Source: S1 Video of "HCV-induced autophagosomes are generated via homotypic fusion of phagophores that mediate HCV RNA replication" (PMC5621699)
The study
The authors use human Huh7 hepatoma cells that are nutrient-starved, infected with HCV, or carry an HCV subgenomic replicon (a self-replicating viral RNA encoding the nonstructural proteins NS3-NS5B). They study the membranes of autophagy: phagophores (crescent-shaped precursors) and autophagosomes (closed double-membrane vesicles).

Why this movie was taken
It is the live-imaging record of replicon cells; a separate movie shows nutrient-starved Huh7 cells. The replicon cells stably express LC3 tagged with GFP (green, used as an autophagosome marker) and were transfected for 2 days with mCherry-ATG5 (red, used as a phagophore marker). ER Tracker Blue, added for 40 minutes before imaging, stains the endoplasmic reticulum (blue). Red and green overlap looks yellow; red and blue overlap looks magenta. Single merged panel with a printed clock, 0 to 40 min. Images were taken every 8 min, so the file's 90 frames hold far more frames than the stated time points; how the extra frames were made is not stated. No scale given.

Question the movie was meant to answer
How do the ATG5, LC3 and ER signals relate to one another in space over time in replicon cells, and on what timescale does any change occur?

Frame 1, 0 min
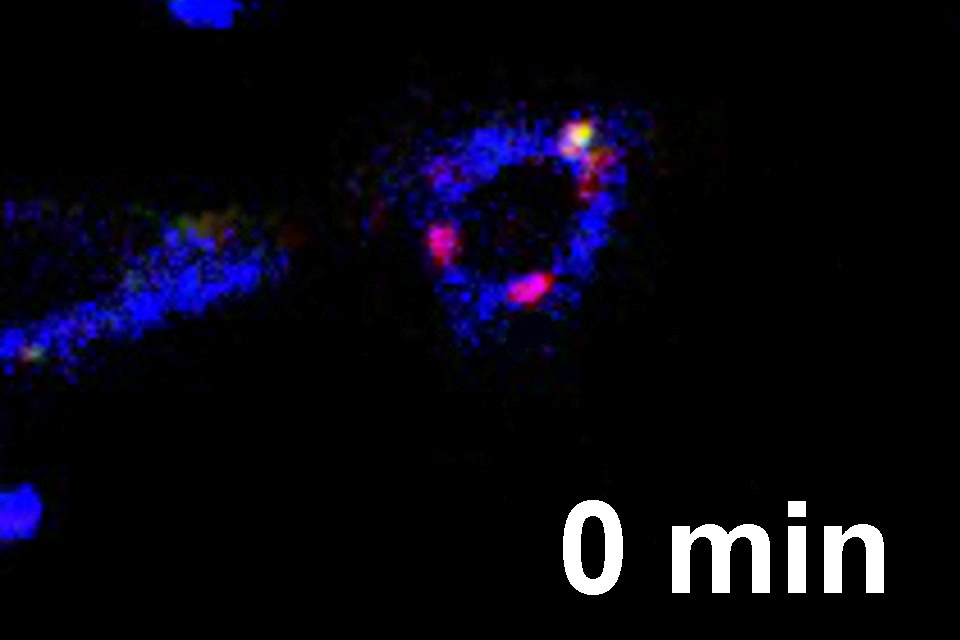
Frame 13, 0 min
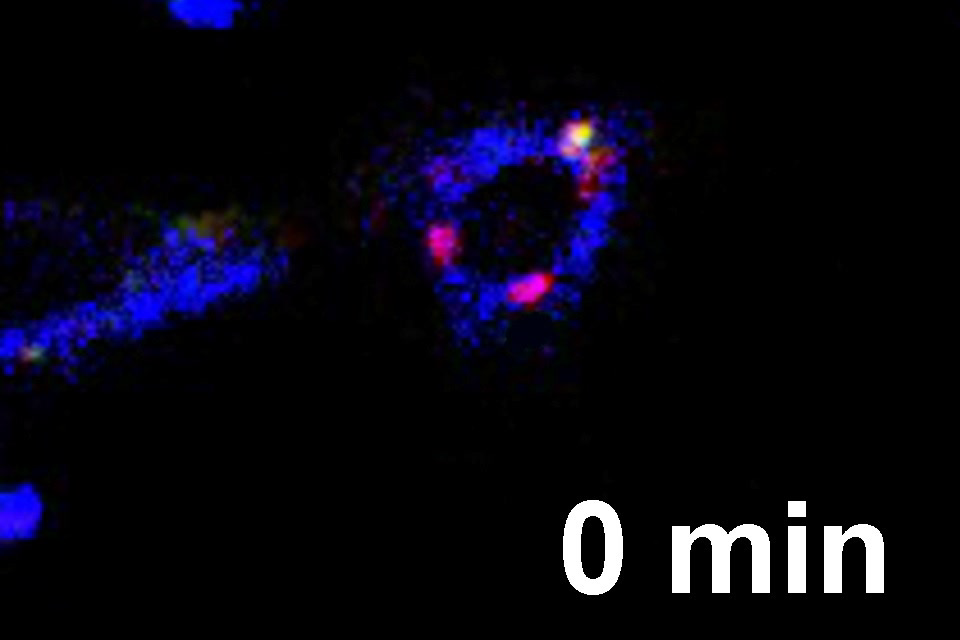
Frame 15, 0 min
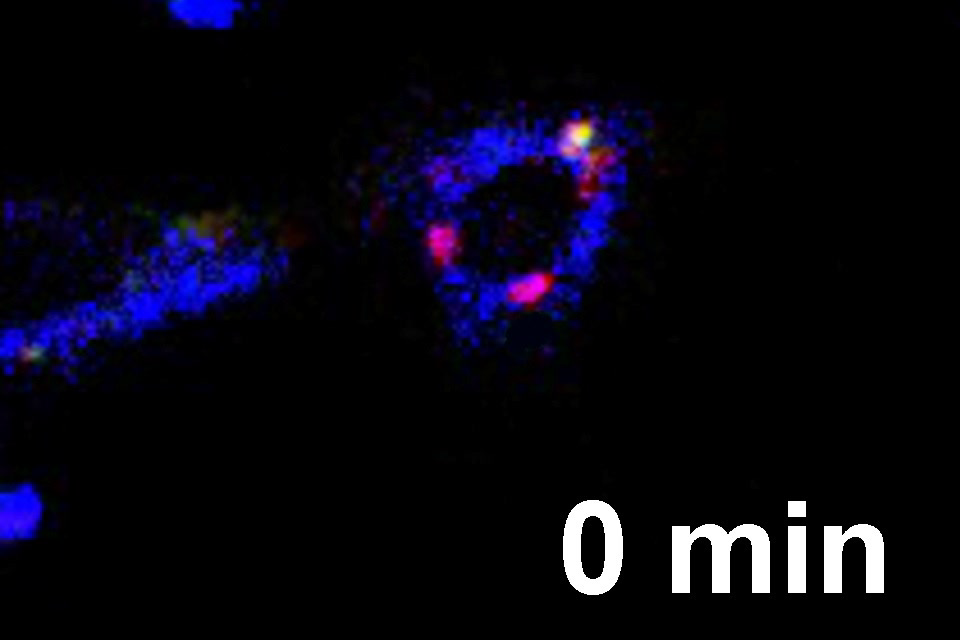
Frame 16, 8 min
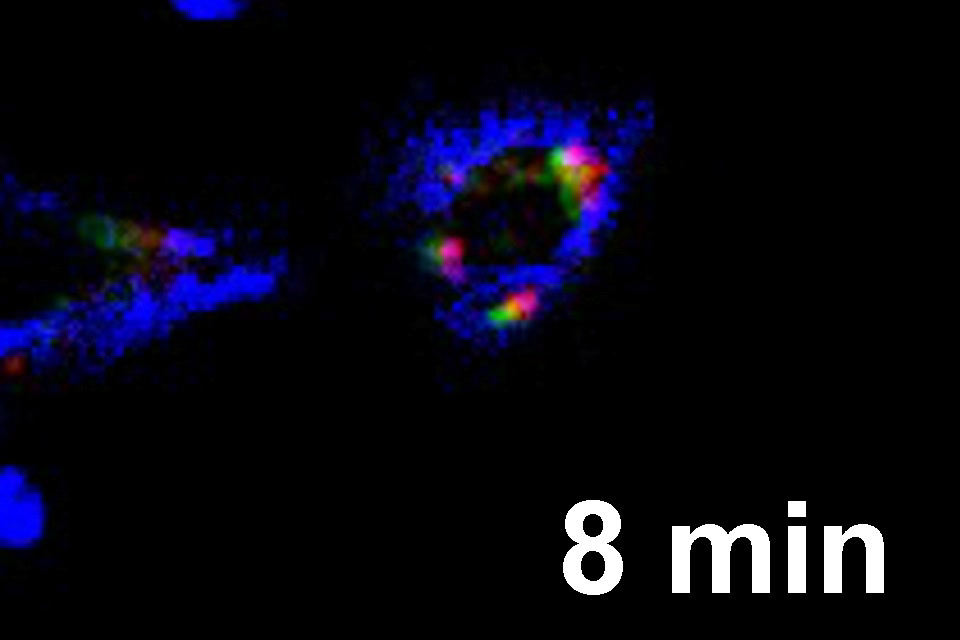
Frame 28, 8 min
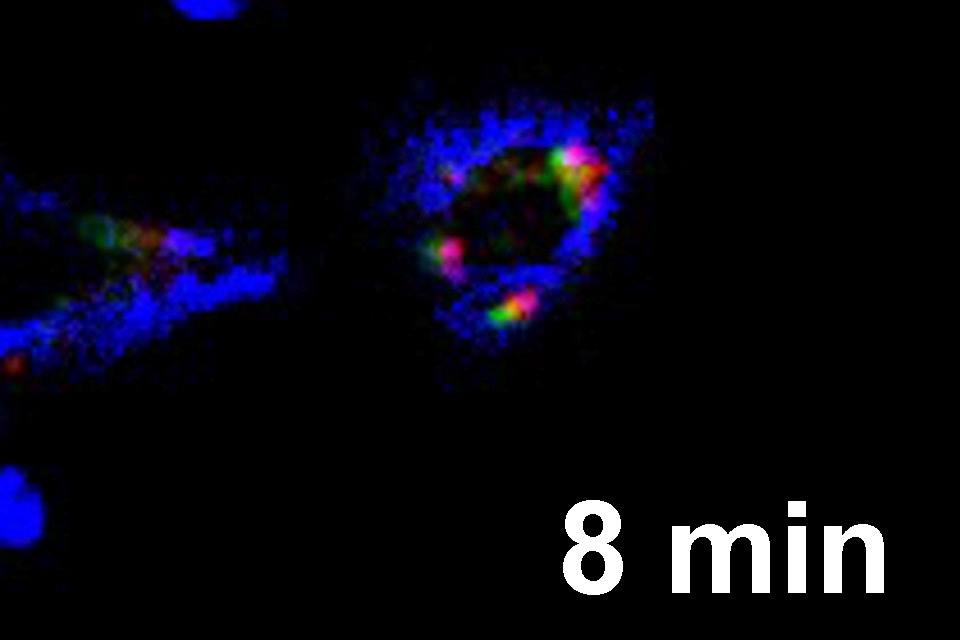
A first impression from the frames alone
ER pattern recurs in three sets while ATG5 foci move over it. Seen: the ER has one pattern at 0, 16 and 40 min, a second at 8 and 32 min including the same straight edge, and a third at 24 min. ATG5 and LC3 foci change within each set. Known: living ER rearranges within seconds to minutes. Inference: ER images were almost certainly reused, so apparent gain or loss of ER contact cannot be followed and the stated timing is less secure. This undermines the ER part of the movie's question.

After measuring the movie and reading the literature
Same cell-membrane pictures reappear at different clock times
In this one 40-minute film, three pictures of the cell's inner membrane network (the ER) serve six clock times, so the film cannot show how autophagy spots gain or lose contact with the ER over time.

What cannot be tested comes first: the original time-stamped files are not available, so the cause of what follows is unknown. The evidence is one movie of one field.

The movie was meant to show ATG5-marked phagophores arising on the ER, gaining LC3 and separating over about 30 minutes. That needs a fresh ER image at each time.

The 90 frames are six stills. With coarse structure filtered out, the ER grain matches in all 4 pairs within the sets 0/16/40 and 8/32 min (r 0.88-0.92, main cell), and in none of the 11 pairs between sets (0.12-0.20). Noise inside the nucleus behaves the same way. In a stricter test that left out saturated areas and foci, 111 of 112 within-set patch pairs exceeded r 0.8 at zero shift, against 0 of 262 between sets. Within-set difference images are nearly empty except at the foci. Static ER, alternating focal planes or a camera pattern would not give this; compression is very unlikely, though not simulated. Reuse of three ER images is close to certain.

Some results are weaker. A few within-set patches fall to 0.62-0.70, the smooth right ER band gives up to 0.80 between sets, and the saturated edge cells cannot discriminate. In the starvation movie one ER image seems to serve all six times (patch median 0.992, but 5th percentile 0.638), and compression is not excluded there.

The foci do change over each repeated ER image, so apparent ER contact is foci set against a repeated backdrop. Two side findings are less settled. Fig 4B prints a green LC3 spot at 0' that S1 lacks; its predicted position falls inside a flat disc found only at that time. Figure and movie are therefore different versions of one time point, and a local edit is likely. At 16 and 24 min green is nearly a scaled copy of red, but the control was mixed, so true overlap remains open.

The paper mentions no shared ER image, and Fig 4B prints the repeats without comment. Duplicated micrographs are a known class of problem (PMC4941872); only this instance is new. Fixed-cell figures still place ATG5 on the ER, and Fig 4C's delay from more than 10 puncta could not be checked. This is an assembly artefact, not biology.

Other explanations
Truly static ER, under 1%: the same noise would have to recur after different patterns had intervened. Published work describes rapid, continual ER rearrangement (PMC8355327, abstract only).

Alternating focal planes, under 2%: could repeat structure, not noise.

Codec carry-over in S1, under 2%: 15-45 dissimilar frames lie between the copies and the changes pass through. Not simulated. In S2 perhaps 15-25%.

Fixed camera pattern, under 1%: would correlate across sets; it does not.

ER imaged only three times to limit light, about 15% as the reason for reuse: fits poorly with A-B-A-C-B-A and is not stated in the Methods.

Red/green match at 16 and 24 min: one source image or channel mix-up about 45%; genuine overlap, bleed-through or compression about 55%. The control came out mixed. For a shared image: the neighbour matches at the same two times (unexplained 11-14%, dim r 0.81-0.87). Against: the neighbour already has dim r 0.66 at 0 min, and S2 reaches dim r 0.52 at 0 min, 0.66 at 2 min and 0.75 at 4 min without whole-copy behaviour. Dim-pixel similarity is therefore not diagnostic.

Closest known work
Nearest opened: PMC4941872, a survey of 20,621 papers, 3.8% with duplicated images, defining simple duplication and duplication with alteration. Same: one micrograph standing for more than one condition. Differs: still figures rather than one channel of a movie. What is left as new is only this instance.

PMC12505991 (opened): journal duplication screening; no movies in the passages read.

PMC3171170 (opened): live imaging of Atg16L1 precursor fusion, dependent on syntaxin 7; neighbouring biology, not a test of ER timing.

PMC8355327 (not opened, abstract): rapid ER rearrangement.

No correction or retraction of PMC5621699 appeared in checks or 29; the search covers open PubMed Central only.

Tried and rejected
Shifted copies between ER sets: none. Red or green reuse across times: best noise r 0.39 in the main cell and 0.54 in the neighbour (G0/G40), following the ER grouping; overlay or chroma crosstalk could explain it, so not claimed. Dim-pixel red/green similarity as proof of one source image: dropped after the control in a check. Edge cells as evidence: dropped, saturated. Native pixel grid: uninformative. Texture at the disc site at 16 min (lowest CV 0.21): not distinctive. Compression was not simulated, and Fig 4B was not correlated numerically.

